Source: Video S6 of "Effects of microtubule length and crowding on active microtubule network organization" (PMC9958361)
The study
The authors use computer simulations, plus experiments with purified proteins, to ask how microtubule length, density and crowding affect the way microtubules and cross-linking motors organize. There are no cells: pig brain tubulin polymerizes in a sealed glass chamber about 20 µm high at 33 °C, with ATP, GTP, docetaxel and 20 nM human KIF11-mGFP, a plus-end-directed motor that cross-links microtubules.

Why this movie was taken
It is the experiment at the highest tubulin concentration tested (55 µM), with a few pre-polymerized, GMPCPP-stabilized tracer microtubules added so that single filaments can be seen. Left: tracers (AlexaFluor 568, 14% labelled). Right: the overall microtubule network (CF640R-tubulin, 3.5% labelled). Both are greyscale; the motor is not shown. Spinning disk confocal; which z-slices or projection this movie shows is not stated. Printed clock 00:46:00 to 01:01:00 (h:min:s, counted from the start of imaging, itself about 3 min after warming), 16 frames, 1 min apart. Scale bar 25 µm.

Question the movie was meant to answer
What do individual microtubules, and the network as a whole, do over time under these conditions?

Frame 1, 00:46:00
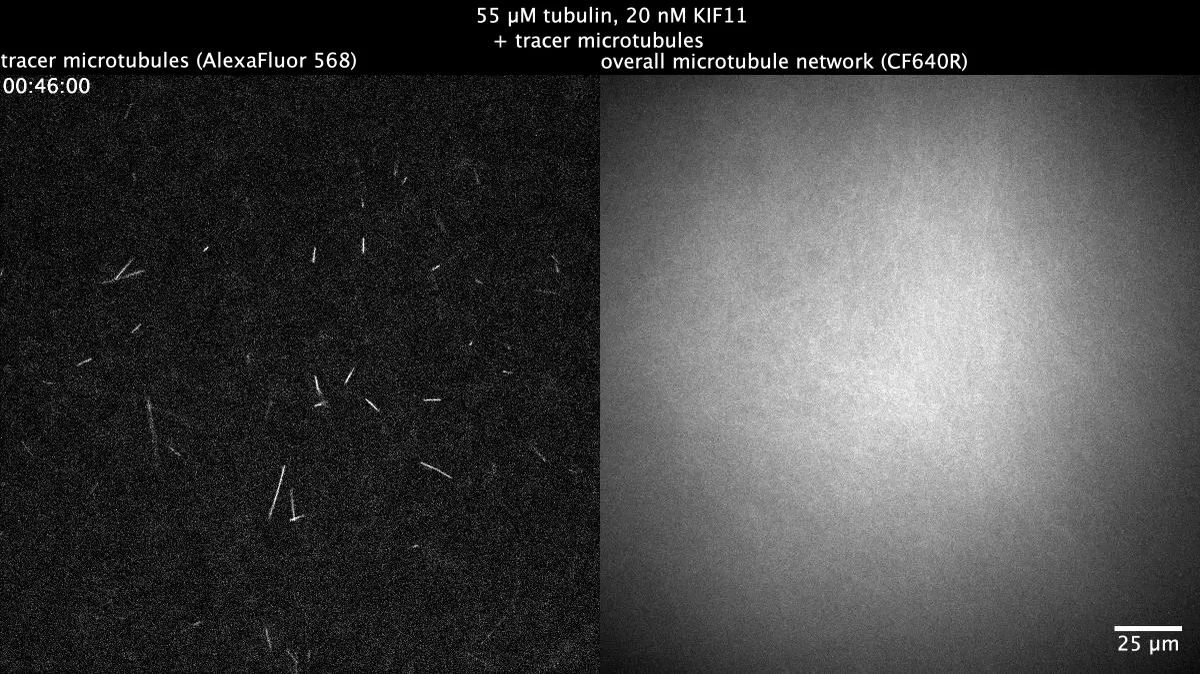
This is a reconstituted mixture of stiff polymers and motors. Tubulin, stabilized by docetaxel, assembles into a crowd of microtubules, and KIF11, a four-headed motor, binds two of them at once and burns ATP to walk toward both plus ends. In other work it slides antiparallel microtubules apart, and on parallel ones it can gather plus ends into asters. At 55 µM tubulin, a dense crowd should restrict how far filaments can turn, so the experiment asks whether motors still move individual microtubules and whether those movements reshape the network.

At 46 minutes the network fills the field as a nearly continuous mass with only faint, fine streaks and no obvious asters or separate thick bundles. In the study's companion recording (Video S5), the same motor makes asters at 10 µM tubulin and aligned bundles at 25 and 40 µM, whereas at 55 µM a dense network is already present at the first frame and its coarse texture smooths out by this time; this field is therefore probably a late, crowded state. The central brightness appears in all those samples, so it is more likely uneven illumination than contraction. Within this mass, the sparse GMPCPP tracers are straight rods, from about 2 to 25 µm long, as expected for such stiff polymers. They point in several directions and some cross or touch, so they show no single shared alignment. The fainter, blurred ones are probably out of focus. One frame cannot reveal sliding, nor a tracer's polarity.

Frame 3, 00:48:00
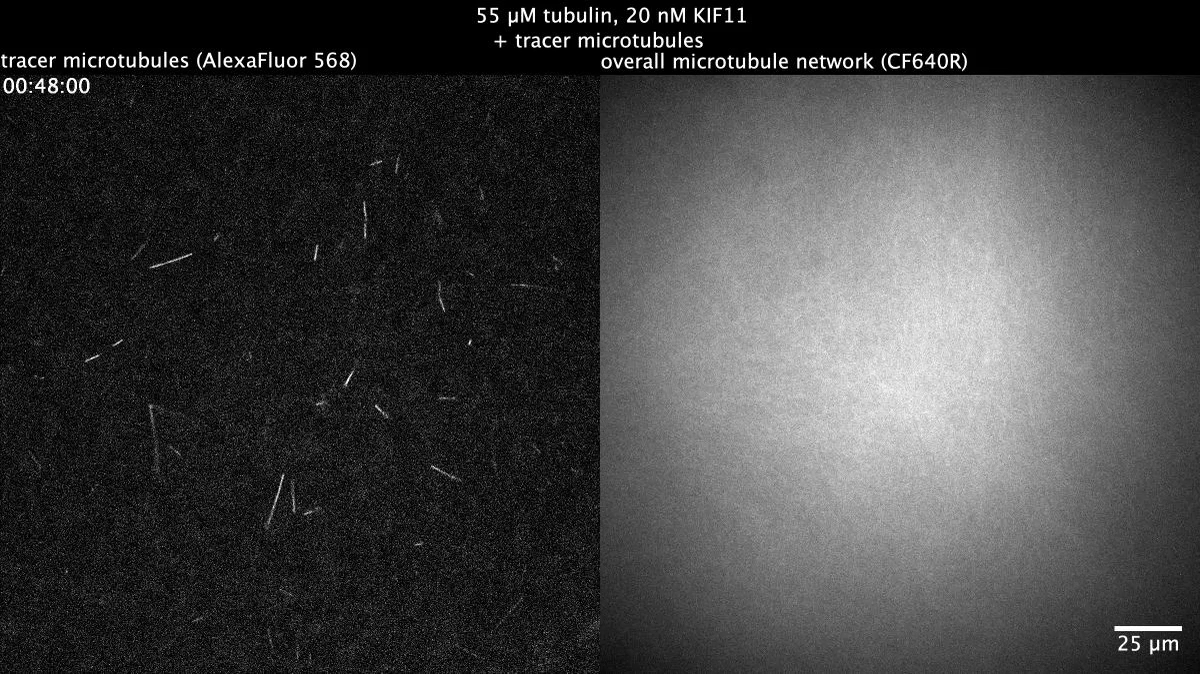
KIF11 is probably sliding individual microtubules lengthwise through the crowd while the network as a whole stays put. One long tracer, lying across a shorter one at 46 minutes, travels about 18 µm along its own axis in two minutes without turning, roughly 150 nm/s. The shorter one slides about 10 µm along a different axis, so the pair uncrosses.

Nearby tracers move unequally and in opposing directions: two short neighbours pass into closer range from opposite sides, while others barely move. Bulk drift would carry them all together, and diffusion would not favour such a steady run. Antiparallel sliding fits better. Because KIF11 usually steps at only tens of nm/s, the fastest tracer may be riding on neighbours that are themselves moving, though I cannot see those partners.

Most tracers keep nearly the same angle, consistent with crowding that blocks rotation but permits sliding. The network shows no contraction or asters, so filaments evidently exchange places without reshaping it at this scale.

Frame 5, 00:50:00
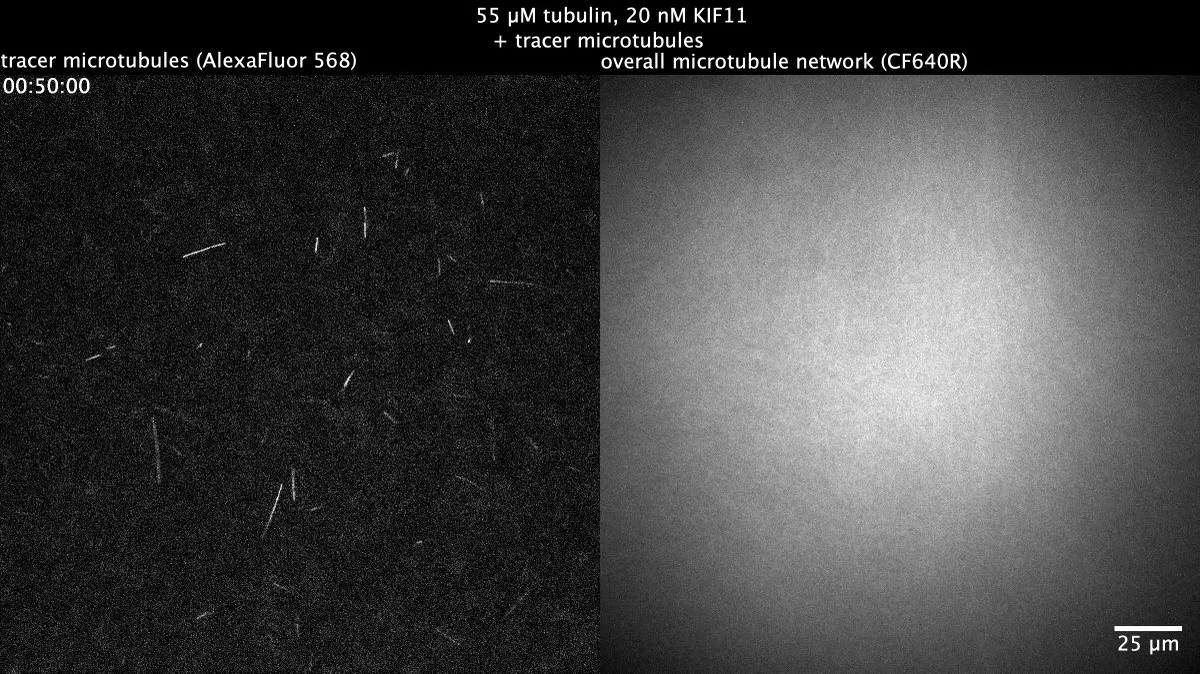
KIF11 is probably driving antiparallel sliding between near neighbours, and this interval gives the clearest evidence yet. A tracer that looked bent at 48 minutes has become two nearly parallel rods whose facing ends are roughly 16 µm apart, each having travelled along its own axis in opposite directions. These were almost certainly two overlapping microtubules slid past each other: at 47 minutes they looked like a single rod of about 7 µm, yet each of the separated rods is itself about 6 µm long, so one filament did not simply break in two. Nearby, two long tracers a few micrometres apart also slid in opposite directions, each by about 4–5 µm (roughly 30–40 nm/s, near KIF11's usual stepping speed).

The fastest tracer keeps its direction but slows from about 140 to 85 nm/s, while another barely moves for a minute, then advances about 4 µm. Such changes could reflect shifting partners of different polarity. Some rods stay nearly still, and one dims as it slides, probably leaving focus. The network remains even, with no asters or contraction, so motion continues inside it without visible large-scale rearrangement.

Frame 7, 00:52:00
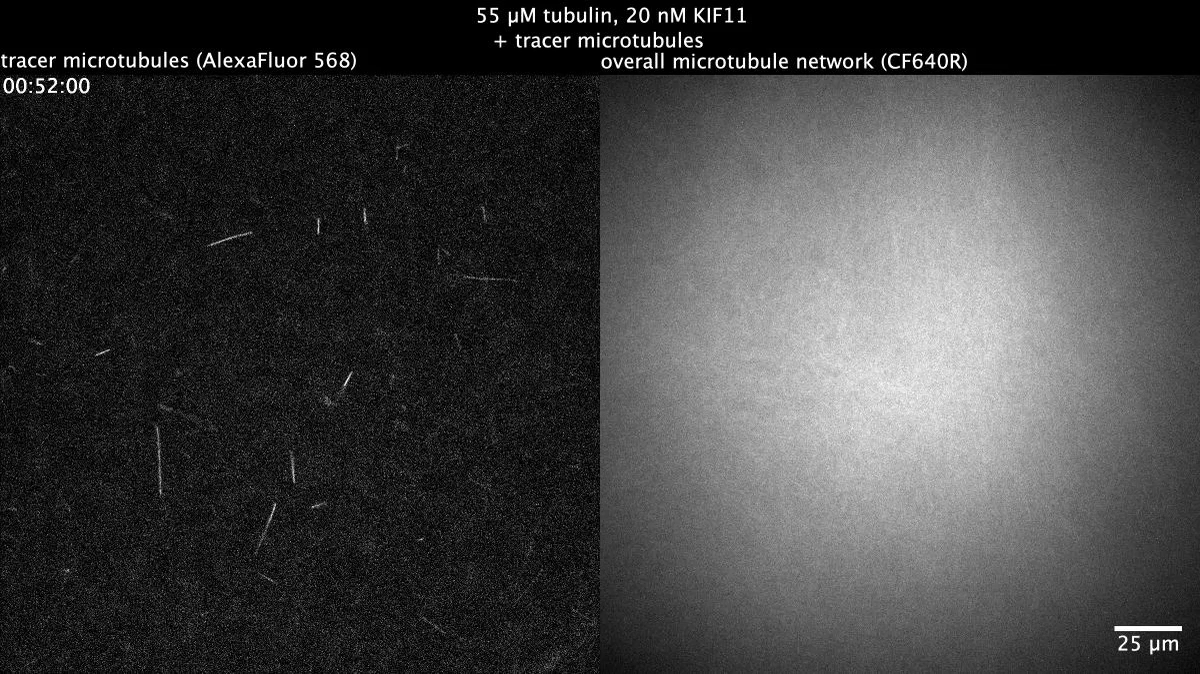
KIF11 is probably keeping many microtubules in steady one-way motion, with each filament's direction set by its hidden polarity. The opposing long neighbours from the last note continue, each advancing about 7 µm at roughly 55–60 nm/s. That is about twice the roughly 30 nm/s used for KIF11 in simulations based on measurements at this temperature (PMC6198040). A motor walking on both filaments of an antiparallel pair adds its two speeds, so this pace is what one filament would reach if its partner were held still by the network. Two other long tracers, far apart, travel in opposite directions along their own axes, at roughly 80–95 nm/s and at similar paces in both minutes. Diffusion would not give such even runs, and they are faster than a single sliding pair would allow.

A short tracer between these moving filaments shifts less than about 0.5 µm, which argues against bulk flow. It may be pulled equally by opposing partners, or be poorly coupled to the network. Another tracer fades as it slides, probably tilting or leaving the focal plane.

Orientations barely change and the network stays even, so these movements of several micrometres still produce no visible contraction or asters.

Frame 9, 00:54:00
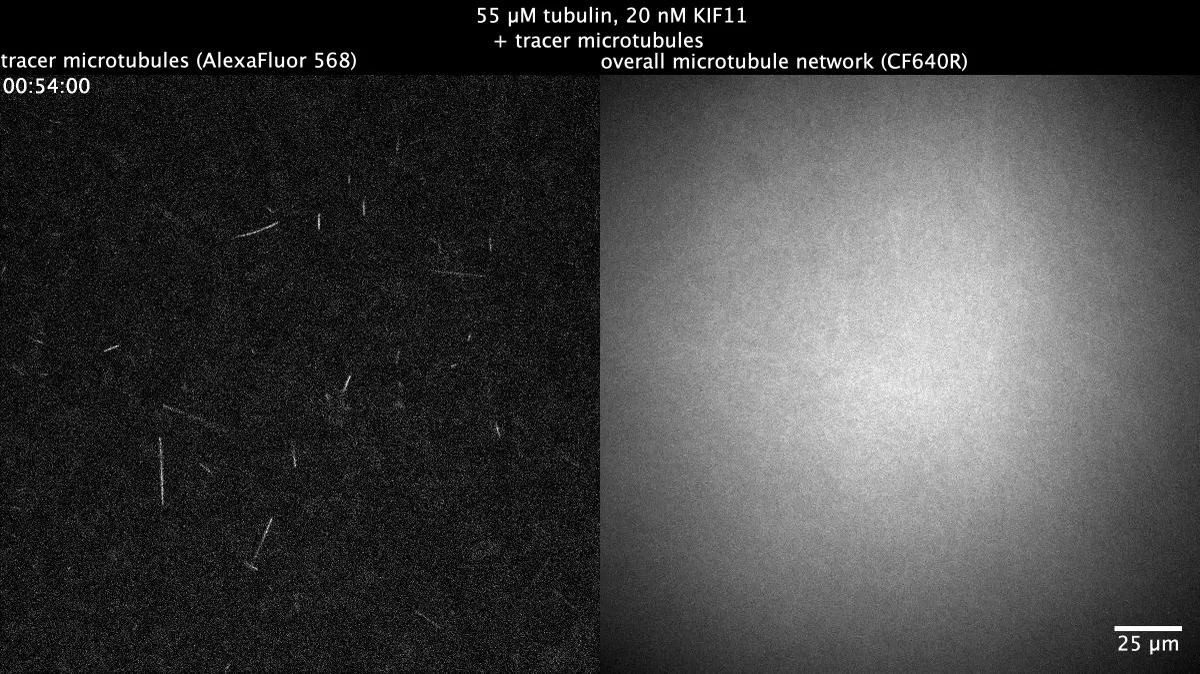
KIF11 is probably still driving sustained, polarity-dependent sliding. The two distant long tracers keep travelling in opposite directions, now for about four minutes, each covering roughly 12 µm at about 85–110 nm/s. The two opposing neighbours also continue, slower, at about 45–50 nm/s, while a short rod near the middle of the field shifts only about 1 µm. Pace is set filament by filament: one short tracer that had been creeping now slides about 12 µm, some 8 µm of it in the first minute, whereas a near-parallel one that had been advancing almost stops.

One of the fast tracers is now gently curved, yet both its ends kept advancing. Perhaps its leading part is being guided along differently oriented neighbours; uneven motor forces bending it are another possibility. Elsewhere, a short tracer slides about 8 µm on its own axis while the longer of the two opposing neighbours slides toward it, so that neighbour's leading end reaches it; filaments on different axes can converge without visibly turning.

Some tracers fade while others appear or sharpen, which suggests that some motion is out of the imaged plane. The network still shows no asters or contraction: local transport persists without visible coarsening.

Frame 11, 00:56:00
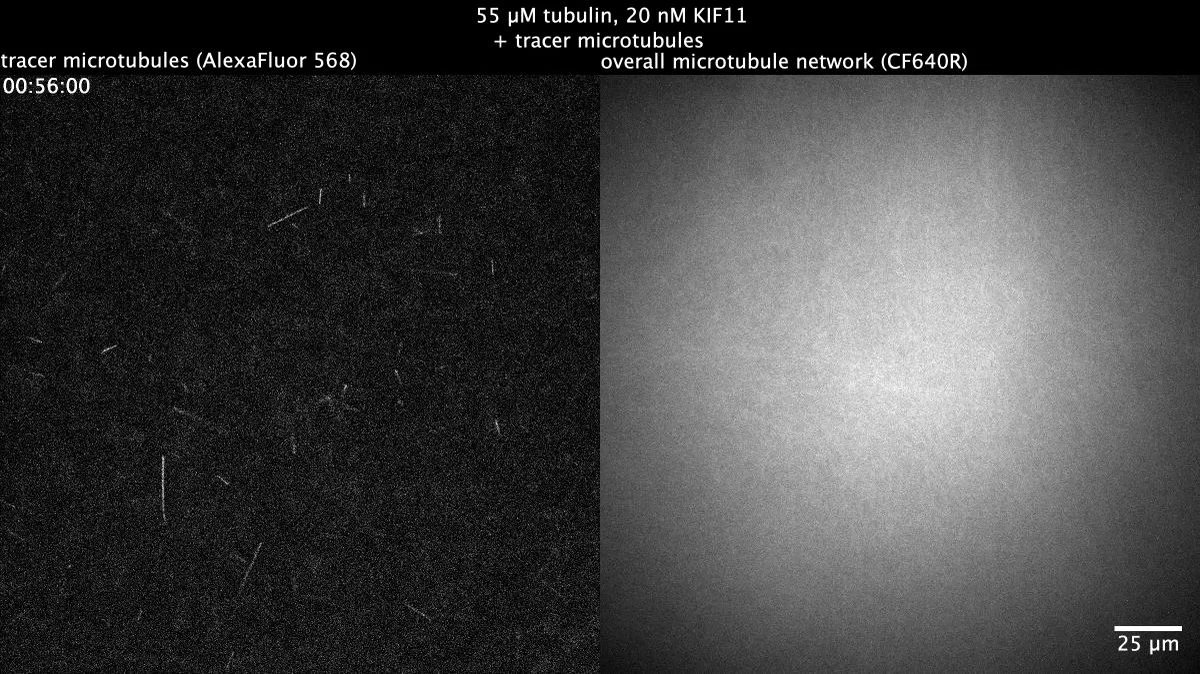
KIF11 is probably still sliding microtubules along paths set by their neighbours, and the curved tracer now shows how. It advances another 12 µm or so, at roughly 130 nm/s and then 70 nm/s, and its rear follows where its front had been, so the filament straightens on the leading part's heading. That favours guidance along differently oriented neighbours over buckling by uneven motor force. A short tracer overlaps it at 55 minutes and has come out on its other side by 56.

The two opposing neighbours now part company in speed. The longer covers about 10 µm at roughly 85 nm/s and slides across the short tracer its leading end had reached, neither captured nor turned; the shorter covers about 4 µm in the first minute, then only about 1 µm. They therefore do not drive each other as one isolated pair; each has its own partners. If motors link the crossing filaments, the attachment gives way, though they may also lie at different depths.

Near-parallel short tracers show the mixed polarity again: one travels about 10 µm, another about 9 µm in the opposite direction. The bright rod near the middle stays put for a minute, then looks shorter and dimmer, more likely from tilting out of focus than from disassembly, given its GMPCPP lattice.

The network shows no asters or contraction: filaments still pass through one another's neighbourhoods without visibly collecting.

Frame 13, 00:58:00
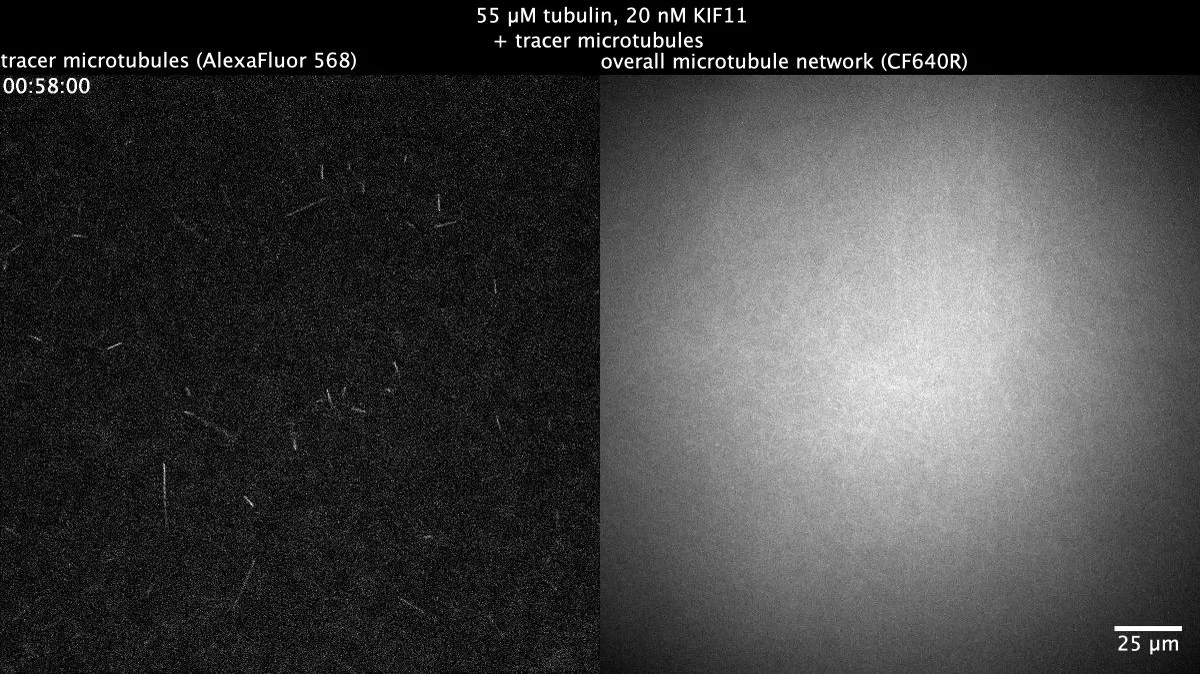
KIF11 is probably still sliding microtubules along a crowd that sets their course, and a short tracer shows this best. It travels about 12 µm in two minutes, at roughly 85 then 120 nm/s, while its axis and path both swing by about 10 degrees. The crowd therefore allows modest turning when a filament is moving, perhaps as it follows obliquely aligned neighbours.

Several near-parallel short tracers move the same way, by about 4–9 µm, which suggests similar polarity or shared carriers. Another, about 25–40 µm from the nearest of them, slides about 7 µm in the opposite direction. A longer oblique tracer advances about 8 µm on its own axis, crossing where one of the group had just been, so bulk flow cannot explain these motions.

The longest bright rod slides only about 3 µm, mostly in the first minute, possibly because opposing motor forces now nearly balance. The network shows no new bundles, asters or contraction, so transport and large-scale reorganization remain uncoupled at this resolution.

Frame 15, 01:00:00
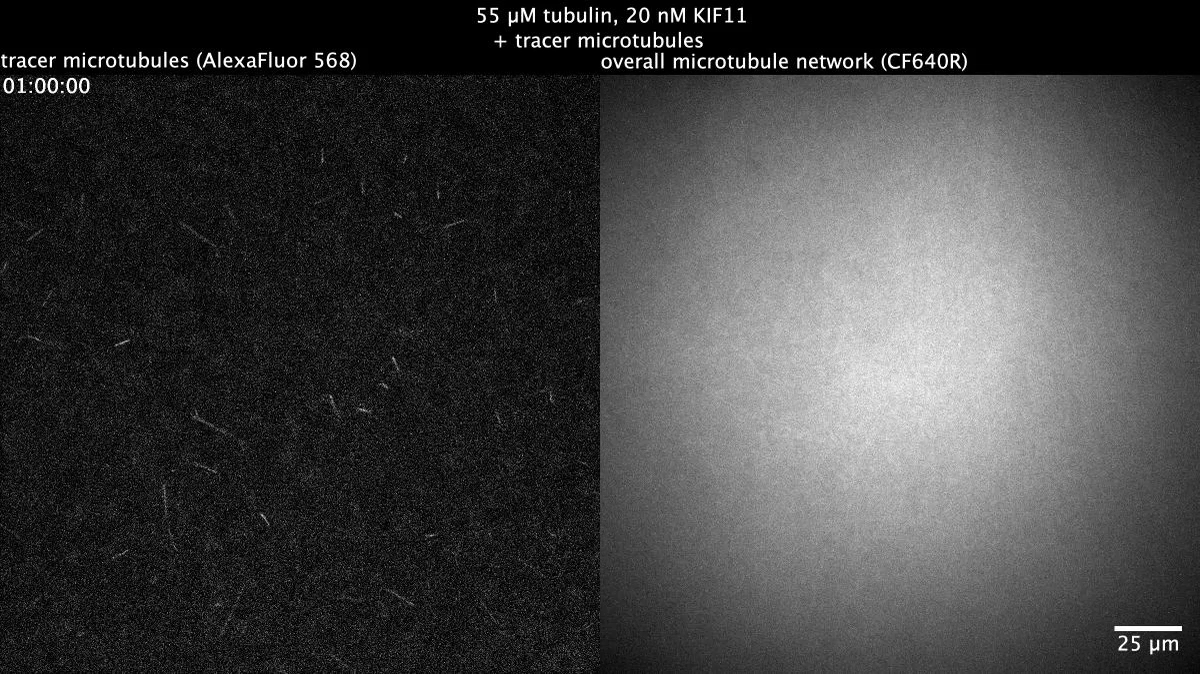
KIF11 is probably re-engaging a nearly stalled microtubule, which suggests that slow phases reflect temporary combinations of partners rather than permanent trapping. The longest bright rod, which had advanced only about 3 µm, now slides about 8 µm along its axis at a fairly even 60–70 nm/s. Its leading end veers sideways by a few micrometres while the rear stays on the old heading, so the filament curves gently, as expected if it is again guided onto obliquely aligned neighbours.

Other tracers change pace independently. One short rod moves almost 3 µm, then nearly stops, while a long oblique one advances little before picking up speed. A short rod slides about 8 µm until it meets that oblique tracer's end; one frame of contact cannot show capture. Some tracers fade and others sharpen, probably as they leave and enter focus.

The network still forms no asters or visible bundles and does not contract, so individual transport remains uncoupled from coarsening.

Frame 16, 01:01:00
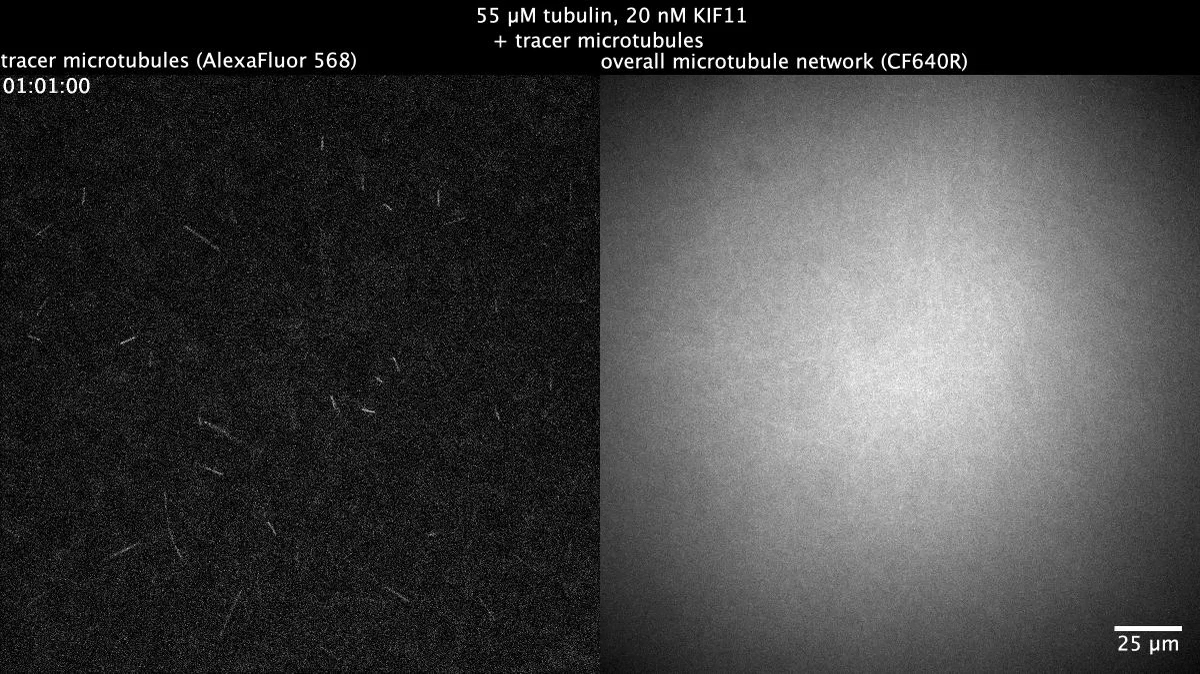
KIF11 is probably still sliding microtubules at the end of the movie, and one encounter shows that contact need not lead to capture. The short rod that had met the oblique tracer's end advances roughly 3 µm along its own axis, while the oblique tracer slides away by about 3–4 µm, near 50–65 nm/s, leaving a small gap. If motors linked them, that link was brief.

Opposing transport persists: one short tracer moves about 5 µm along its axis, while distant rods on roughly similar axes move about 2–4 µm the other way. Another short tracer, motionless over the previous minute, runs about 5 µm in this one, so stalls are reversible. The longest bright rod advances about 3 µm, with its curve now clearer, consistent with continued guidance onto oblique neighbours. Another long rod shifts only about 1 µm.

The network still forms no asters or visible bundles and does not contract. Over these 15 minutes its faint streaks shift together by only about 3 µm (some 4 nm/s), far less than the tracers travel, while their fine pattern gradually changes. Motors therefore probably keep exchanging filaments within a crowd whose large-scale organization looks unchanged, although sparse tracers cannot exclude fine local sorting by polarity.

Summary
KIF11 can bind two microtubules and, by walking to both plus ends, slide antiparallel partners apart. Here it probably drives GMPCPP-stabilized tracers through a dense crowd. From 46 to 48 min, one long tracer slid about 18 µm along its own axis (roughly 150 nm/s). From 47 to 50 min, two overlapping rods slid apart, and neighbours a few micrometres apart moved in opposite directions until 54 min, mostly at 30–60 nm/s; then one sped up to about 85 nm/s while the other nearly stalled. Other long tracers kept one direction for minutes at about 70–110 nm/s. Most held their angle, as expected if crowding blocks rotation, but a few bent or turned modestly, apparently following obliquely aligned neighbours (52–58 and 58–61 min). Pace varied: some rods hardly moved, others stopped and restarted. Tracers also met, crossed and separated without lasting capture, though some may have passed at different depths. Throughout, the network showed no contraction, asters or separate thick bundles; as a whole it shifted only about 3 µm, while its faint fine texture slowly changed. Filaments thus travelled far within a structure whose large-scale form stayed the same.

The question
Individual microtubules slide lengthwise, often persistently and in opposing directions, while the network keeps its large-scale form. The movie answers the descriptive question clearly at this resolution. The 46, 50, 54, 58 and 61 min frames show tracers displaced by many micrometres beside a network without new large structures; the 50–54 min frames show opposing neighbours, which bulk flow cannot explain. It answers the mechanism only partly: the motor and filament polarity are unseen, and there is no motor-free control. Fine bundling or polarity sorting could be hidden in the dense label, and 15 minutes cannot exclude slower reorganization. This movie has one tubulin concentration; the companion series (Video S5), with asters at 10 µM, aligned bundles at 25 and 40 µM and a near-uniform network at 55 µM, ties the state to high tubulin but does not separate crowding from filament number, length or motor-to-microtubule ratio.

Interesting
First, some tracers move at 80–150 nm/s. KIF11 was modelled at about 30 nm/s, based on measurements, with gliding assays at 33 °C (PMC6198040), so warmth is an unlikely cause. An antiparallel pair could separate at about 60 nm/s; faster runs suggest filaments riding on neighbours that are themselves moving. Such carriers must be small or mixed in direction, because the network as a whole drifts at only about 4 nm/s. I am confident in the speeds, unsure of the cause. Titrate KIF11, inhibit it with STLC, and photobleach stripes in the network to measure carrier motion.

Second, moving tracers curve, and in one the rear followed the front's path. The crowd may act as a set of tracks that steer filaments. I am moderately sure; one-minute sampling limits this. Faster imaging with denser tracers could compare paths with local orientation.

Third, in one region several nearly parallel short tracers slide in opposite directions, where the network has faint streaks along a similar axis. This could be a locally aligned, mixed-polarity domain. I have low to moderate confidence because tracers are few. Polarized-light imaging and polarity-marked tracers would test it, and show whether polarity sets direction.

